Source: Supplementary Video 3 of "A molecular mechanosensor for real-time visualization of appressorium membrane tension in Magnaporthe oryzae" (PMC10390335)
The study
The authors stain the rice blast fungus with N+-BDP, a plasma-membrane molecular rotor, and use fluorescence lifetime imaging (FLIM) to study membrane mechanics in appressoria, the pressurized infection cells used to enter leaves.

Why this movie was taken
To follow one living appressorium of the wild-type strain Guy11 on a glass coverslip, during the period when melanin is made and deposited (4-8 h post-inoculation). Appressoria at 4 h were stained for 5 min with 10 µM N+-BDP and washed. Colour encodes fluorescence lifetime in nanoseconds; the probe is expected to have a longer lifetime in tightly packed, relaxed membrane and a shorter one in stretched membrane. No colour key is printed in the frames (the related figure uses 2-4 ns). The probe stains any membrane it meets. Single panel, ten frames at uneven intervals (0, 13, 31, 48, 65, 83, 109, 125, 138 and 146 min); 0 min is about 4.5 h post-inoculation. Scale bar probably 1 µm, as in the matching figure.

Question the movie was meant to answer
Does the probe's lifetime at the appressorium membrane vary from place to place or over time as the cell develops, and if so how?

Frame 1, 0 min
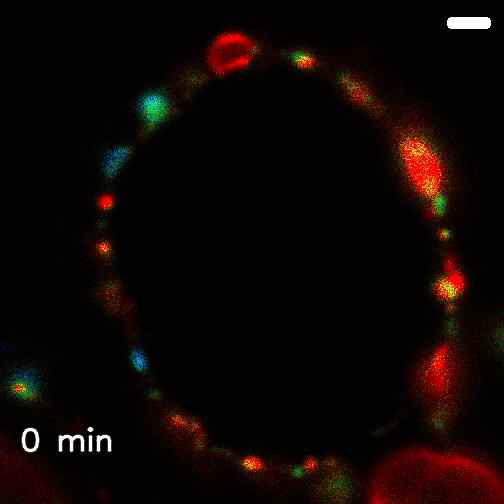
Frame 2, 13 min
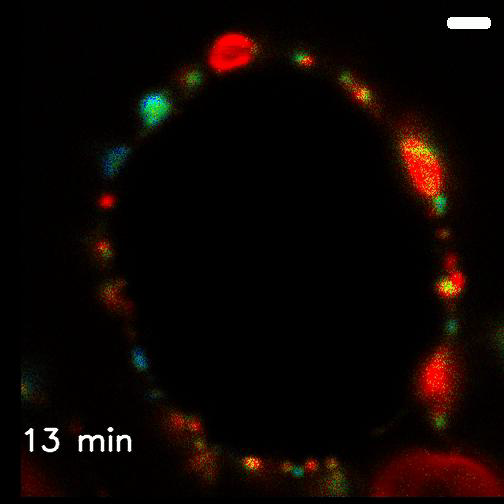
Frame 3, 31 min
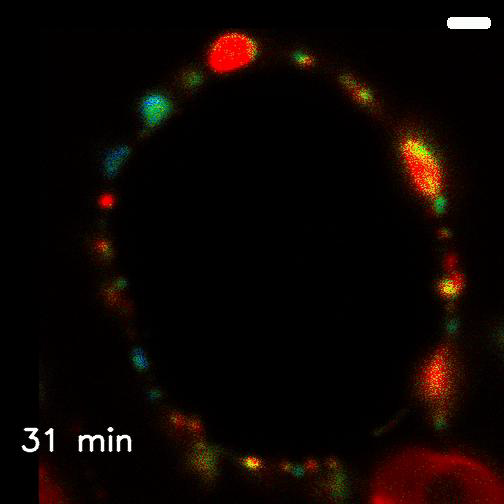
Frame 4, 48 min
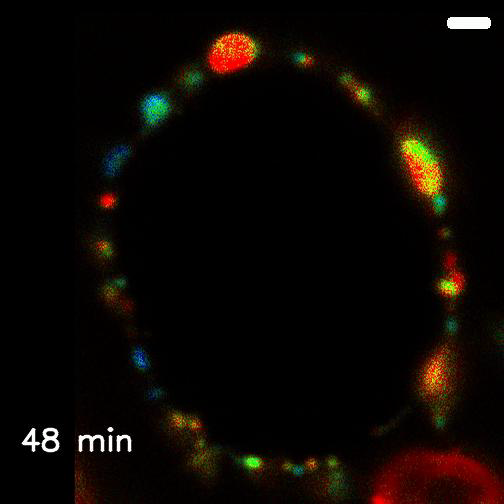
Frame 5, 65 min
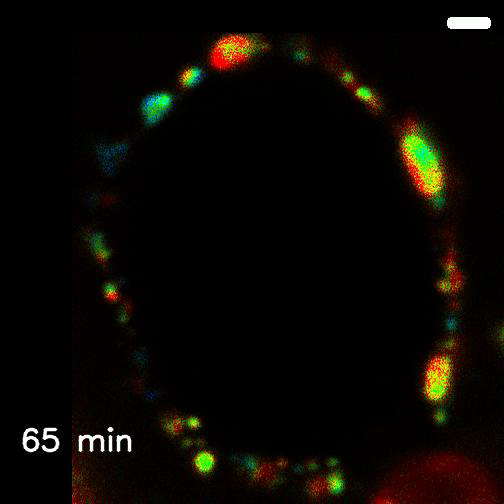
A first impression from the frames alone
The stain forms a fixed, beaded ring rather than a continuous membrane outline. Seen: discrete bodies keep their order and position for 146 min with near-dark rim between them, a dark interior, and lifetime classes alternating over about a micrometre. Established: lipids in a continuous fluid membrane usually mix over micrometres in seconds to minutes, and appressoria are glued down by extracellular mucilage. Inference: the beads may be wall-anchored membrane domains, places where dye gets through a sealing melanized wall, or extracellular adhesive or lipid deposits at the contact edge. In the last case the rotor would report the viscosity of a setting adhesive, not membrane tension.

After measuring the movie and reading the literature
Tension dye marks fixed beads around infection cell
In one filmed rice blast infection cell, a dye meant to show stretching of the outer membrane lit up a lasting ring of beads; in one younger cell imaged in 3D, similar beads lie around the edge of a smoothly stained cell, so the beads may be secreted deposits and not membrane, though this was not tested directly.

The decisive tests, a membrane marker, a mucilage or lipid stain, plasmolysis and bleaching, are absent from the files and cannot be run. What follows separates what is seen from what is inferred.

Seen: the rice blast appressorium in this movie is outlined by a string of beads. Of 53 maxima in the first frame, 33 are refound at 13 min, 38 at 48 min and 20 at 146 min, against 8-11% by chance. The rim profile correlates with the first frame at 0.94, falling to 0.63. Part of the late loss looks like a focus change, and registration hides any absolute motion. The one neighbouring outline in the field is continuous, so the gaps are real, though a faint rim joins many beads. The observation holds for one cell.

Other movies help with meaning, one cell each. In the unmelanized 4 h cell, 25 maxima lie beyond the edge of the smoothly labelled basal disc, some at the glass in side view. Only 6 of the 25 have lifetimes of 3.0 ns or less; 18 are at 3.5 or more, close to the body, and some could sit on the cell's flank. At 7.5 h two short-lifetime bodies are clear of the rim. Both melanized cells show a basal belt with a dark or patchy dome. The alb1 cell is labelled all over and has no bead ring, which is against a general adhesive ring. In Fig. 3 of the paper, tricyclazole and buf1 panels show beads outside a smooth ring.

I infer, at about 60%, that many beads are extracellular deposits made conspicuous as melanization hides the membrane. Of the reader's options this favours the third, with wall sealing as contributor. The setting-adhesive idea has no direct support.

The authors read the pattern as tension domains anchored to the wall and plot a lifetime fall of 3.94 to 3.31 ns. My hue proxy falls from 3.78 to 3.42, within persisting beads as well as elsewhere, while one blue bead stays near 2.8. One bead is hollow, then filled by 31 min, as a vesicle or as slow dye entry would look. Glycerol raises lifetime, and mature cells keep a thin rim, so tension still contributes or may explain much. NR12S arcs are smooth at 24 h, which argues against a beaded membrane.

The source paper is the nearest known work; it prints the beads (Fig. 1g) but, in what I read, does not discuss persistence or an extracellular location. Open-access searches found no such reassignment.

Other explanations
1. Wall-anchored membrane tension domains (authors' reading), about 18%. For: lifetime falls with maturation, glycerol response, no ring in alb1, thin continuous rim. Against: outside beads in the 4 h cell and detached bodies at 7.5 h; smooth NR12S.
2. Dye entering the membrane only through patches of a sealing melanized wall, about 15% as main cause. For: 1 of 1 alb1 movie and 3 of 3 melanin-deficient panels label the whole outline, while melanized domes are dark or patchy. Against: beads already present around the unmelanized 4 h cell; dye in a fluid membrane should spread within minutes (established knowledge), yet gaps last 146 min.
3. Membrane-bound protrusions or cortical vesicles, about 7%. For: hollow top bead with 4 ns lifetime at 0 min; internal specks at 7.5 h. Against: outside bodies.
4. Gain, drift or repeated frames: rejected for the pattern. Melanin absorption or quenching darkening the membrane: untested.

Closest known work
Nearest opened: PMC10390335 (source): same beads, read as membrane tension heterogeneity. Left as new: their persistence, and the proposal, untested, that many are outside the membrane.
PMC4912089 (opened, selected passages): chitosan on M. oryzae germ tubes and appressoria mediates adhesion; no rotor dye or bead ring in what I read.
PMC6099410 (opened, selected passages): BODIPY staining of stored lipid in M. oryzae; different dye and question.
PMC8760408 (not opened, abstract only): NR12S and CWP-BDP sensors in Phytophthora infestans.
PMC8224951 (not opened, abstract only): galactosaminogalactan and appressorium mucilage in Metarhizium.
Appressorial mucilage is established knowledge. Six title/abstract searches found no paper reassigning N+-BDP signal to it; non-open literature was not searchable.

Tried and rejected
Drift as cause of fixity: residual under 1 px, but frames were registered, so absolute motion stays untestable. Gain as cause of gaps: one neighbouring outline is continuous. Chance alignment: rotated null 8-11%. Three big beads alone driving the lifetime fall: rejected, the rest falls too. Automated height spans of rendered movies not used, since axes and perspective contaminate them; height claims rest on viewing.

